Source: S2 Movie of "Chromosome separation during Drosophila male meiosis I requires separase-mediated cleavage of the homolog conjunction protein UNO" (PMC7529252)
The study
Drosophila males pair homologous chromosomes for meiosis I without crossing-over, using an alternative linkage system that includes the proteins MNM and SNM. The authors study another protein, UNO, and ask whether and how it takes part in this system.

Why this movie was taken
To follow UNO in a living spermatocyte going through meiosis I, with separase activity not experimentally reduced. The cell comes from a uno mutant male (uno cc1 homozygote) that makes UNO-EGFP from a transgene (bam>uno-EGFP) instead of its own UNO. Magenta is His2Av-mRFP (histone, marks chromosomes); green is UNO-EGFP. Cysts were released from dissected pupal or young adult testes and filmed in culture medium at 25°C on a spinning disc confocal microscope. Single panel; each frame is a maximum intensity projection of 37 planes 0.5 µm apart, about 49 s between frames, about 75 min in total. The printed clock is h:mm:ss. Scale bar 3 µm.

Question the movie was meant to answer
Where is UNO-EGFP relative to the chromosomes during meiosis I, and does its signal change over time?

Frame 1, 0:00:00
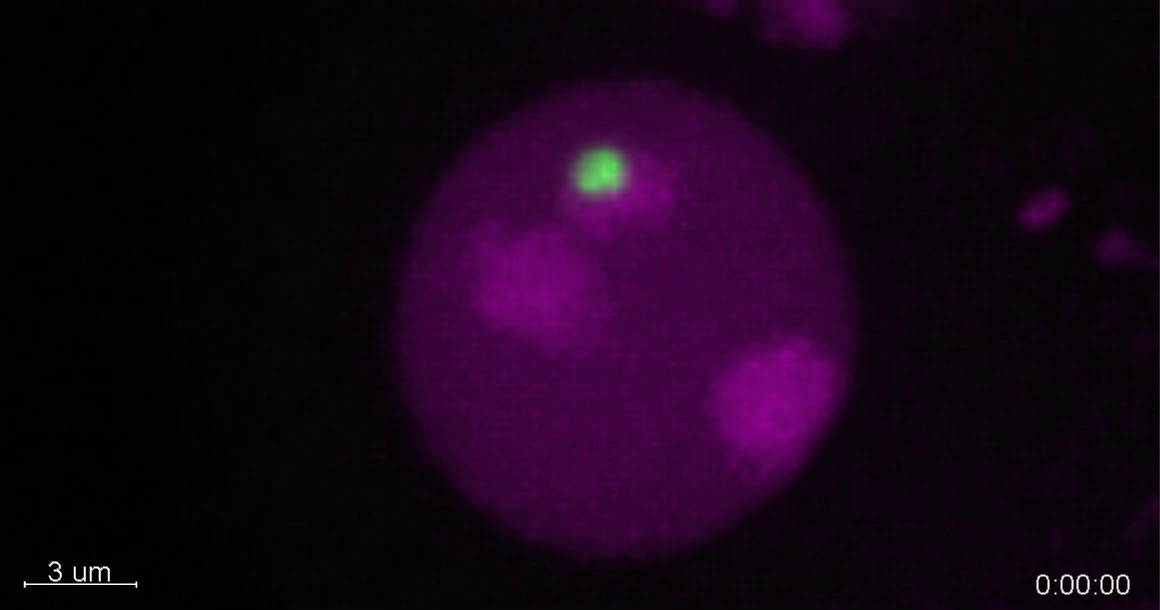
This is a primary spermatocyte preparing to separate homologous chromosomes without crossovers. In most meioses, chiasmata together with cohesion between sister chromatids hold homologs as bivalents until anaphase I. Drosophila males instead use linkage proteins such as MNM and SNM, which in earlier work form a strong spot at the X-Y pairing site in the rDNA and far weaker spots on autosomes (PMC6538143). The linkage must resist spindle pulling while bivalents bi-orient, then let go at anaphase onset, when separase normally becomes active. UNO-EGFP, the cell's only source of UNO, will show whether UNO sits where such a linker should, and whether it persists or is lost as homologs part.

The cell is still in late prophase I. His2Av-mRFP fills a smooth, round nucleus about 12 µm across, so the nuclear envelope is probably intact and holding in unincorporated histone. Chromatin lies in three separate, diffuse territories that have not yet condensed. The two larger ones are probably the major autosomal bivalents; the smaller, fainter one is probably X-Y, perhaps with the tiny fourth chromosomes nearby. UNO is concentrated in one compact body about 1.5 µm wide beside that smaller territory, which fits the nucleolus or rDNA pairing region, although no marker here confirms it. One autosomal territory also contains a UNO speck only about 1% as bright, invisible unless the signal is strongly amplified; the other has none clearly above background.

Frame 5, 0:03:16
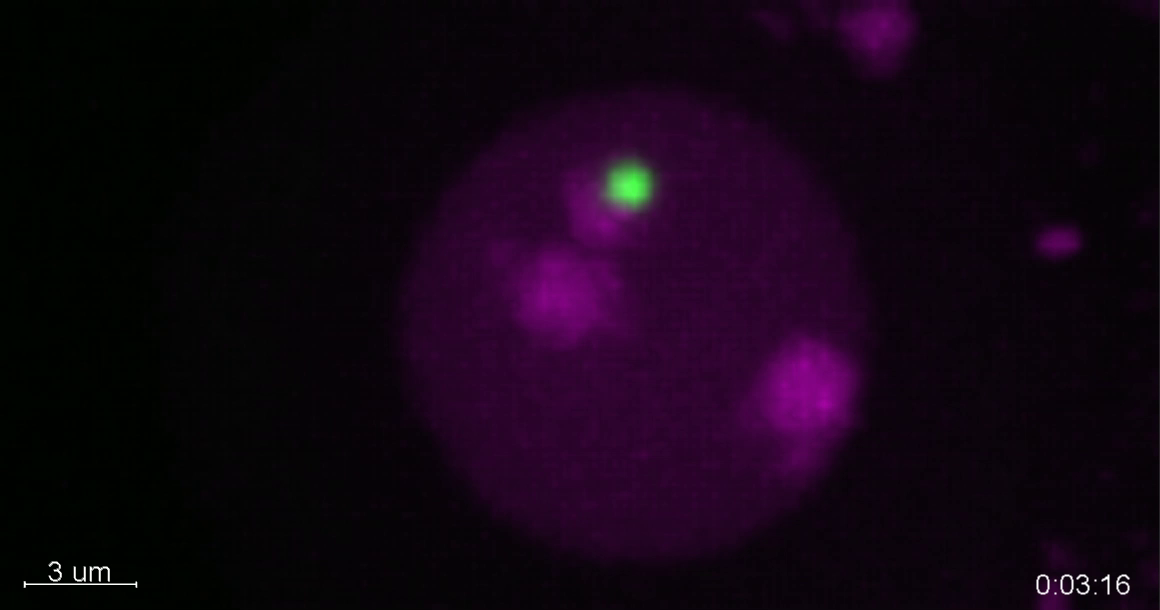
The spermatocyte is starting to condense its bivalents and is probably leaving prophase for prometaphase I. All three chromatin territories draw in, and the two large ones become smaller and more clearly outlined, while the diffuse His2Av in the nucleoplasm fades by about a third. Most of this happens in the last 50 seconds. Free histone is probably leaking out as nuclear pores open, with some perhaps loading onto chromatin. The nucleus stays round with a clear boundary, consistent with earlier work showing that in fly spermatocytes the envelope opens near the poles and persists elsewhere (PMC5957430).

UNO is not lost during this step. Its body tightens slightly, from about 1.55 to 1.5 µm, and its peak rises by under 10% while its total signal stays level, so existing protein is packing closer together rather than more being made. In other spermatocytes, many nucleolar foci of the linker proteins merge into one X-Y dot at this stage (PMC9767379); this body may be finishing that process. It also stays against the presumed X-Y territory as the two shift around each other, which suggests they are attached, although a projection cannot prove contact. The faint autosomal UNO speck moves along with its territory, which supports its being on that bivalent.

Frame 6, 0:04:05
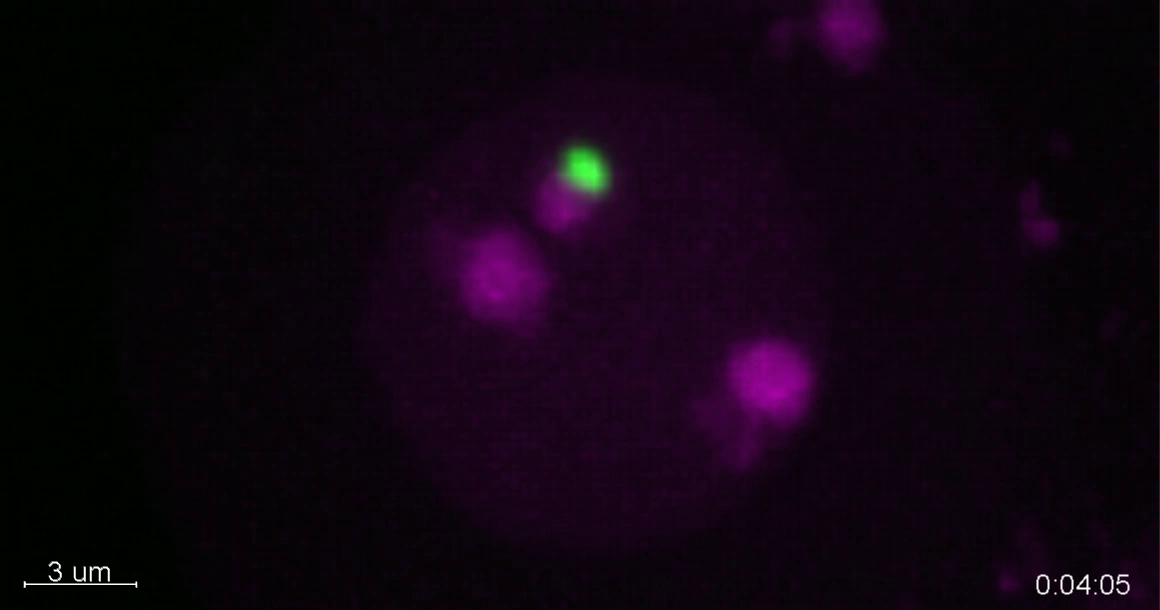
The nucleus is losing its barrier to the cytoplasm, which marks entry into prometaphase I. Unbound His2Av in the nucleoplasm falls sharply within 49 seconds, until the nuclear outline is barely visible, and a very faint haze extends into the cytoplasm. That speed fits free histone escaping through opened pores or gaps better than histone loading onto chromatin. The faint, still round outline suggests that membranes persist around the spindle region.

All three bivalents continue to condense. The two presumed autosomal ones are rounder and sharper, though one keeps a fainter, looser tail. They shift mainly with the whole nucleus, so there is no clear sign yet of spindle pulling.

UNO does not disperse with the free histone, so most of it is probably held in an assembly or on chromatin. Its body stays bright, becomes slightly elongated, and caps one end of the tightening presumed X-Y bivalent, strengthening the case for attachment there.

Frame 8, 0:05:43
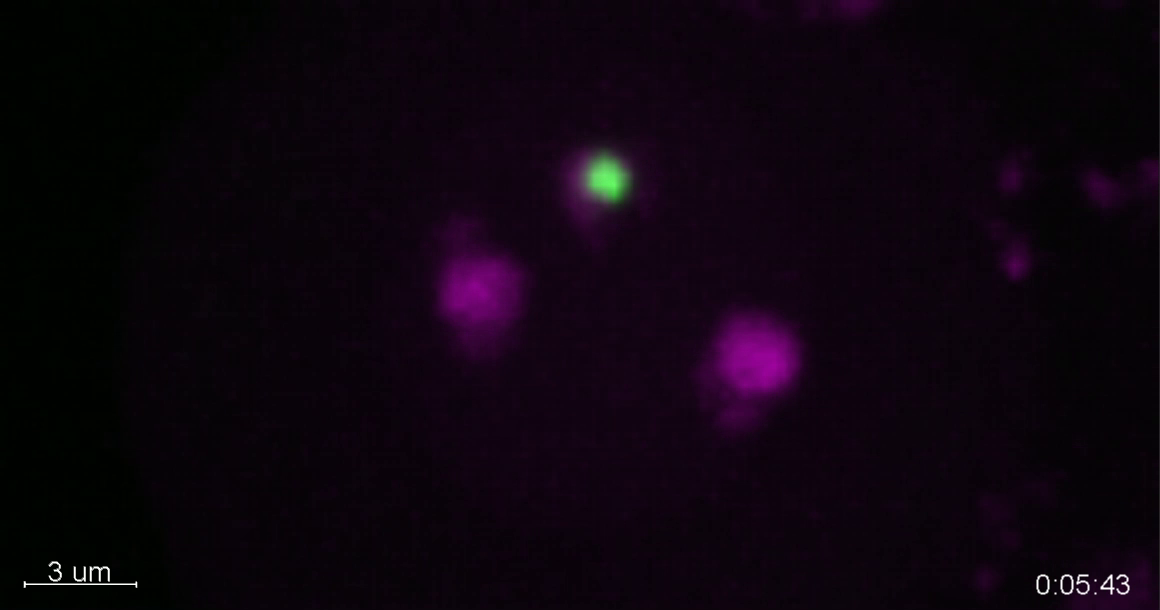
The spermatocyte has nearly finished equalising its nucleoplasm with the cytoplasm and is now in prometaphase I. The remaining unbound His2Av is mostly gone within the first 49 seconds, and the round nuclear outline can no longer be made out, although membranes without histone behind them would be invisible here.

The bivalents now begin to move separately. The presumed X-Y bivalent shifts away from its autosomal neighbour (UNO-to-autosome distance about 3.7 to 4.6 µm) and changes orientation: its faint chromatin first flanks UNO on two sides, then lies mainly on another side. Free tumbling in the softened nucleus is the likelier cause, because in other fly spermatocytes spindle microtubules stay outside the nucleus until three to five minutes after breakdown (PMC5957430), and here the histone drop began only about two minutes ago; microtubules are unlabelled, so early contacts cannot be excluded. Both autosomal bivalents carry faint projections, on opposite sides of one, which are probably arms still condensing.

UNO stays as one bright, rounded body through this reorientation. Chromatin on two sides would fit UNO lying between X and Y, though overlap in the projection could look the same. The faint speck of autosomal UNO is still just detectable in one bivalent, so it too survives the loss of the nuclear barrier.

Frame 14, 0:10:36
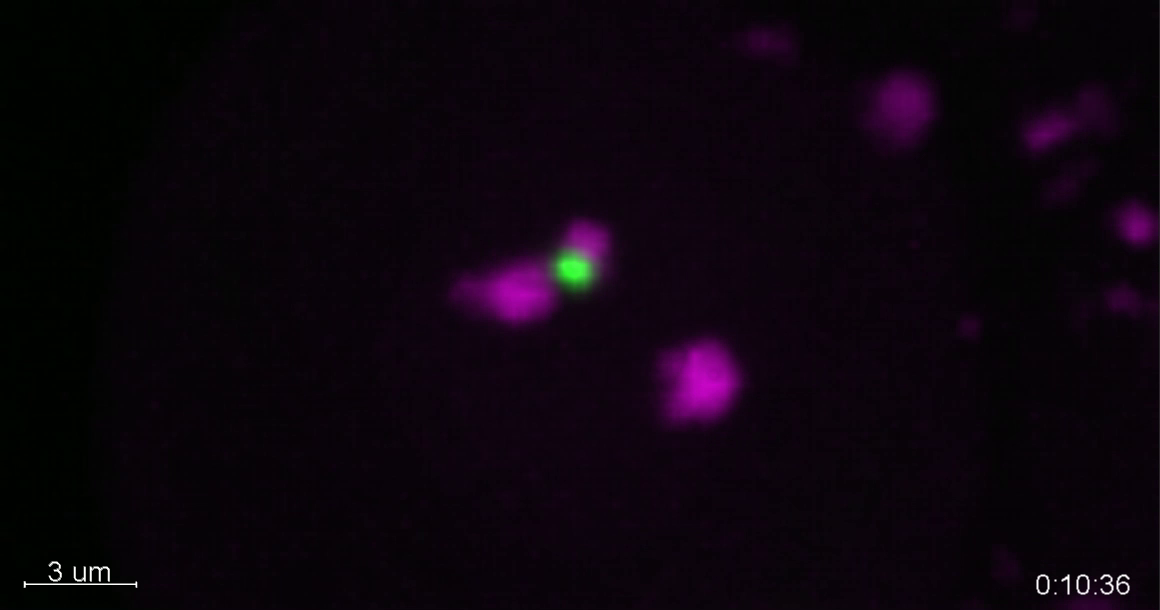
The spermatocyte is in prometaphase I, and its bivalents are now being drawn together. The presumed X-Y bivalent moves about 2 µm in the last 49 seconds, cutting the UNO-to-autosome distance from about 3.3 to 1.7 µm, and the other autosomal bivalent also shifts inward. Movement this directed is probably spindle microtubules and kinetochore motors starting congression, although neither is labelled. The nearer autosomal bivalent swings round and stretches, with a tail pointing away from X-Y, as expected if its centromeres are pulled while its homologs stay linked.

Condensation continues: the X-Y chromatin tightens from a faint veil into a distinct mass, and its weak second projection disappears.

UNO stays bright, tightens slightly from about 1.4 to 1.3 µm, and travels with the X-Y mass through the fast move, strong evidence of attachment. Chromatin now lies mainly on one side of it, so the case for UNO sitting between X and Y remains open; the autosome on its other side is probably just a neighbour. Very faint UNO also remains in the more distant autosomal bivalent. No homologs have separated.

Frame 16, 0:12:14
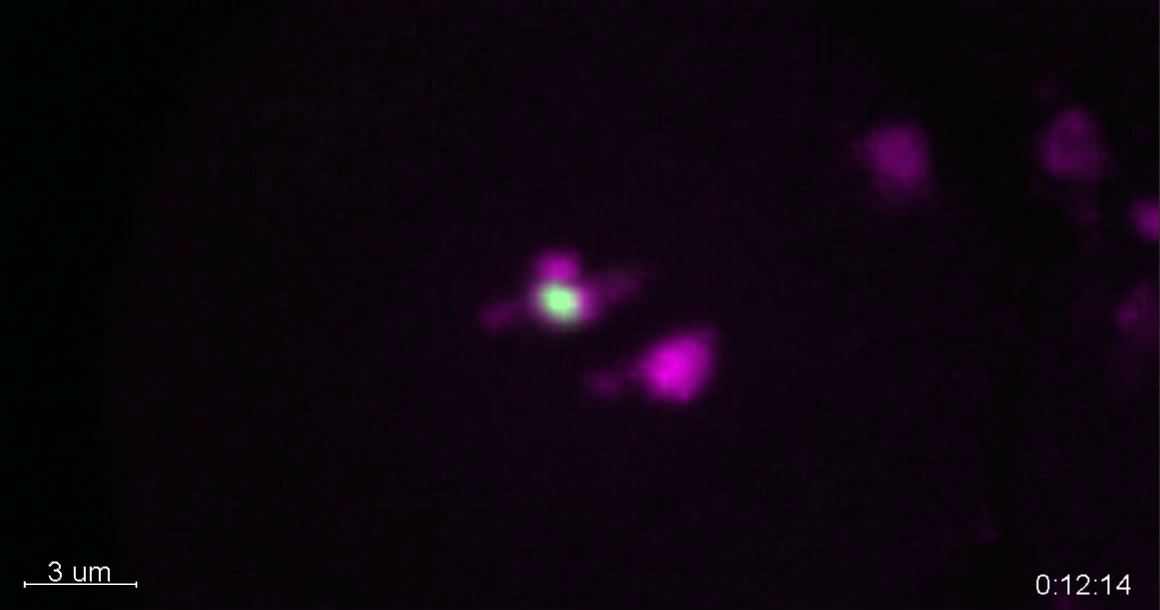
The bivalents are probably becoming bi-oriented, with each pair of homologs pulled toward opposite poles while still linked. Both chromatin groups now carry thin, faint extensions. The group containing UNO extends one on either side, spanning about 4.6 µm, while the separate autosomal bivalent has a trailing knob on one side and a pointed tip on the other. The two groups lie along nearly parallel lines, as expected if one spindle is pulling centromeric regions outward, although the spindle is unlabelled. They also move closer together (UNO to the separate autosome falls from about 4.5 to 3.6 µm), consistent with continuing congression.

The nearer autosome slides into overlap with UNO within the first 49 seconds, so UNO's new overlap with histone is probably superposition in the projection rather than UNO loading onto an autosome. This overlap also makes it unclear whether the paired extensions belong to the autosome or X-Y. The extension facing the separate autosome's pointed end carries a second, very faint UNO speck about 1.7 µm from the main body; it could be the tiny fourth-chromosome bivalent lying there, or a weak site on the autosome. The main UNO body remains bright beside the compact presumed X-Y mass, neither splitting nor fading under this apparent tension.

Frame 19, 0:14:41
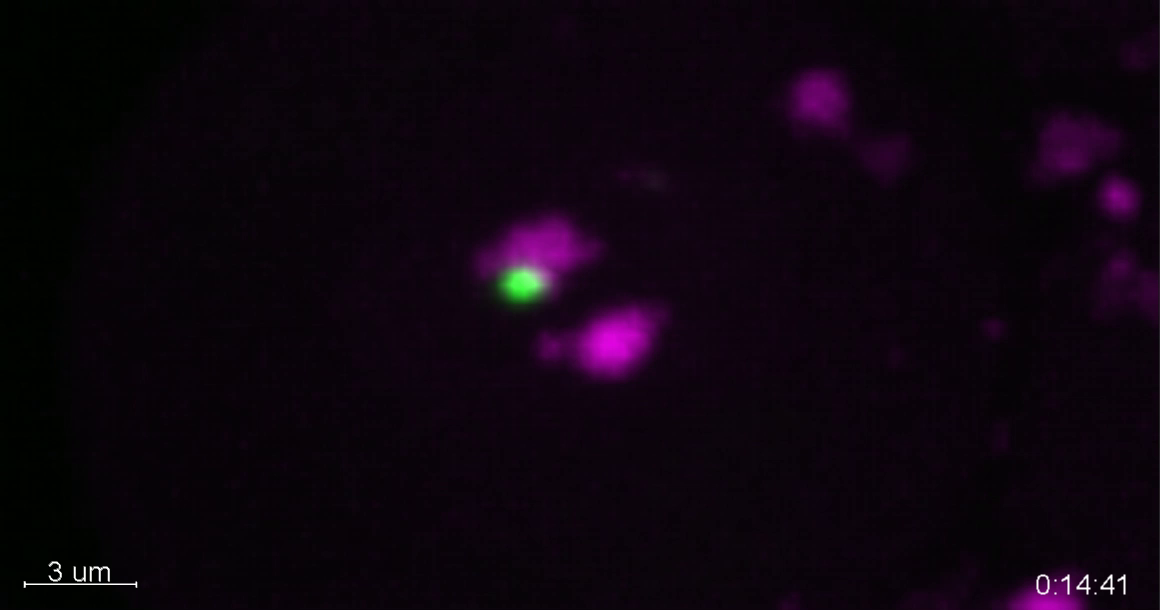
The spermatocyte is still congressing its bivalents under spindle forces, with homologs linked. The separate autosomal bivalent keeps a knob at one end and a pointed tip at the other along nearly the same axis, strengthening the case for bi-orientation. Its knob draws slightly closer in the last 49 seconds, as expected if pulling forces still fluctuate. Meanwhile, the other autosome and presumed X-Y chromatin shift from side by side into one overlapping group, and UNO's distance to the separate autosome falls from about 3.6 to 2.9 µm.

The autosome slides off UNO within 49 seconds, supporting the earlier view that their overlap was superposition. UNO remains one bright body at the edge of the grouped chromatin and shows no clear loss. Its lasting contact fits attachment to X-Y, but a position between X and Y is still unproven.

The faint second UNO speck separates from the chromatin extension and moves out from about 1.7 to 4.4 µm from the main body, carrying a little His2Av with it. A small chromatin unit with its own trace of UNO, moving independently, is probably the fourth-chromosome bivalent, although no marker identifies it.

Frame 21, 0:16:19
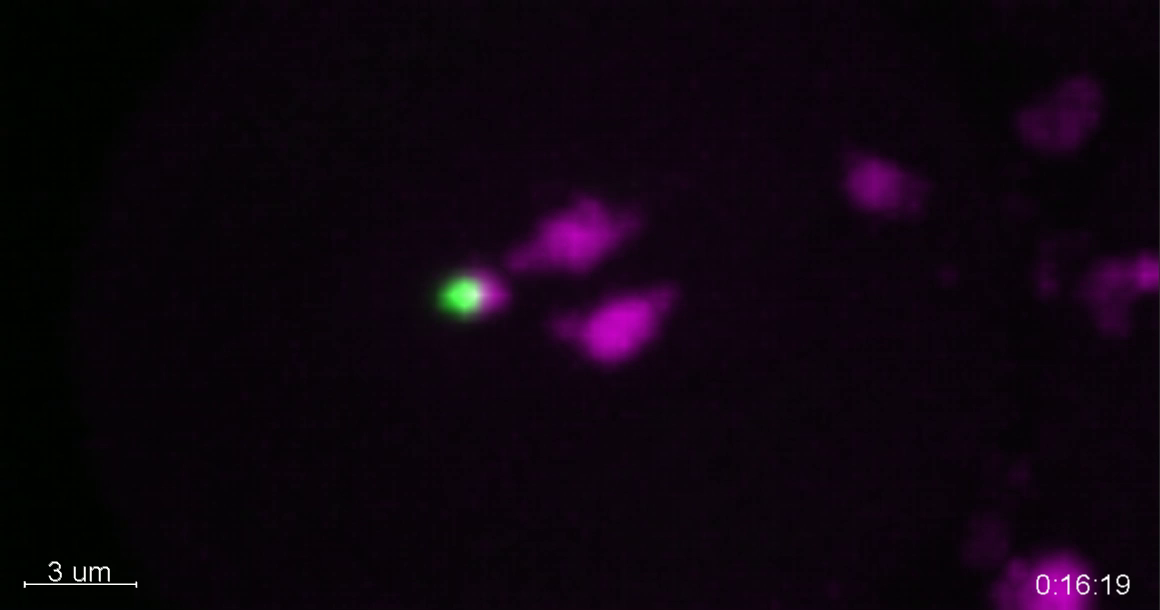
The spermatocyte is still in prometaphase I, and its presumed X-Y bivalent is probably being pulled out of the group by unbalanced spindle forces. It first stays beside the autosomes, then moves about 2 µm away in the last 49 seconds; UNO's distance to the lower-lying, previously separate autosome goes from about 2.4 to 4.2 µm. The move runs roughly along the autosomes' shared axis, so kinetochores may be pulling X-Y toward one pole before it is stably bi-oriented, although poles and kinetochores are unlabelled. Grouping was therefore not lasting alignment.

The departure exposes the other autosome, which tapers at both ends nearly parallel to its neighbour. The tapered ends now clearly belong to the autosome, as expected of linked homologs under opposing tension.

UNO leaves with a small chromatin mass, strengthening its assignment to X-Y rather than the autosome. It leads, with visible chromatin trailing on the inward side, and neither splits nor clearly fades. The faint second speck fades and smears until it is barely detectable beyond the other autosome, perhaps by leaving the best focal plane; it does not follow X-Y, which fits a separate chromosome.

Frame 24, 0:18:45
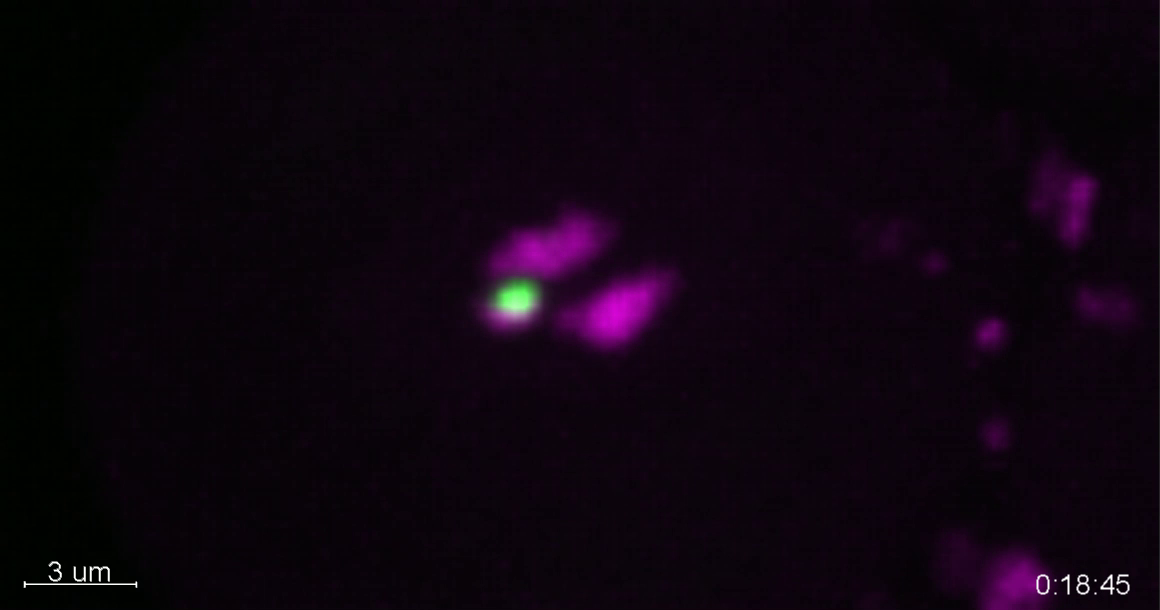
The spermatocyte is still in prometaphase I and is bringing its presumed X-Y bivalent back to the autosomes, so the earlier excursion was reversible. UNO's distance to the lower autosome falls from about 4.2 to 3.6 to 2.8 µm over two intervals, then holds. This pull-and-return is expected when kinetochores are still correcting their attachments.

X-Y also turns during the first 49 seconds: its visible chromatin, which faced the autosomes, swings to the far side, leaving UNO next to the upper autosome. This may reflect a newly captured microtubule or a detached bivalent tumbling. UNO stays attached through the turn, but chromatin on just one visible side still leaves a position between X and Y unproven.

The upper autosome lengthens into two connected lobes, perhaps its homologs stretched apart while still linked. The lower one keeps its parallel axis, consistent with sustained bipolar tension. The main UNO body neither splits nor clearly fades. The faint second speck sharpens again and closes in from about 5.5 to 1.8 µm from it, ending over the upper autosome; the fourth-chromosome bivalent joining the group would explain this, but UNO on the autosome itself would look the same here.

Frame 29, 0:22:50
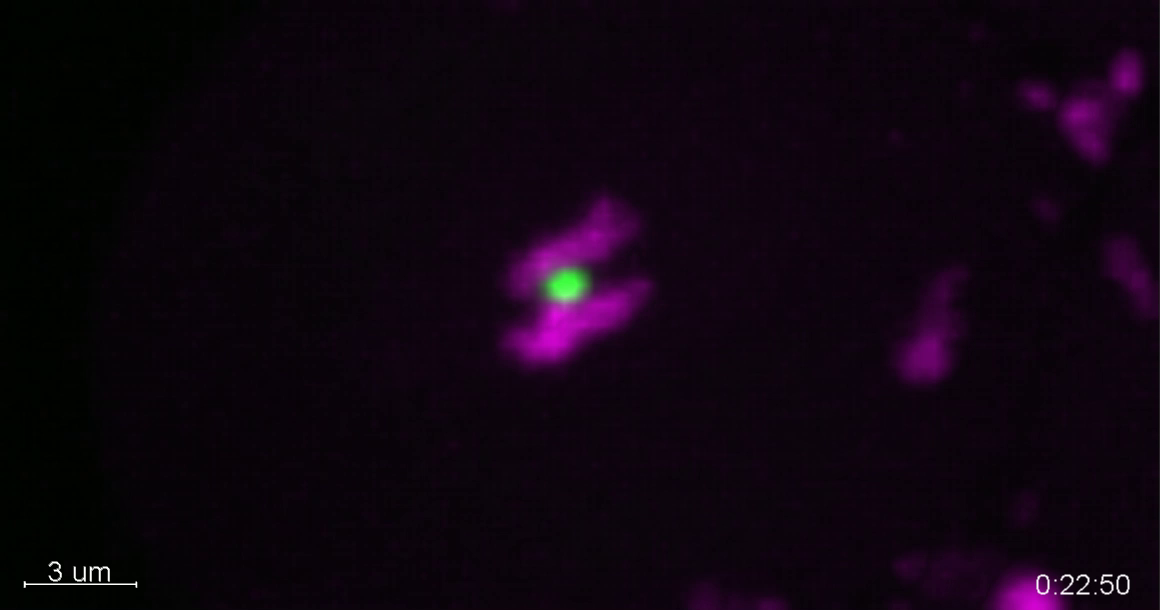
The spermatocyte has gathered its bivalents into a metaphase-like group, probably as balanced pulling by the two spindle poles brings X-Y between the autosomes. The main move is over within about 100 seconds: UNO's distance to the lower autosome falls from about 2.8 to 2.6 and then 1.4 µm, and UNO then keeps its place between the two autosomes to the end of the interval, so this alignment has been steadier than the earlier grouping.

The autosomes now lie side by side and lengthen from about 3.5 to just over 4 µm, with parallel axes. This fits linked homologs under sustained tension along one unlabelled spindle. The upper one briefly shows extra projections before forming two connected lobes again, so it was probably still adjusting.

UNO sits near the middle of the autosomes' length, where an X-Y linker would be expected at the equator. The small presumed X-Y chromatin moves in with it: for most of the interval it is a separate, short lobe between the autosomes, stretched along their shared axis and overlapping UNO, which fits X-Y now bi-oriented with UNO near its middle. It merges with the lower autosome in projection only at the end. UNO remains one bright body, with no clear loss, and no homologs have separated.

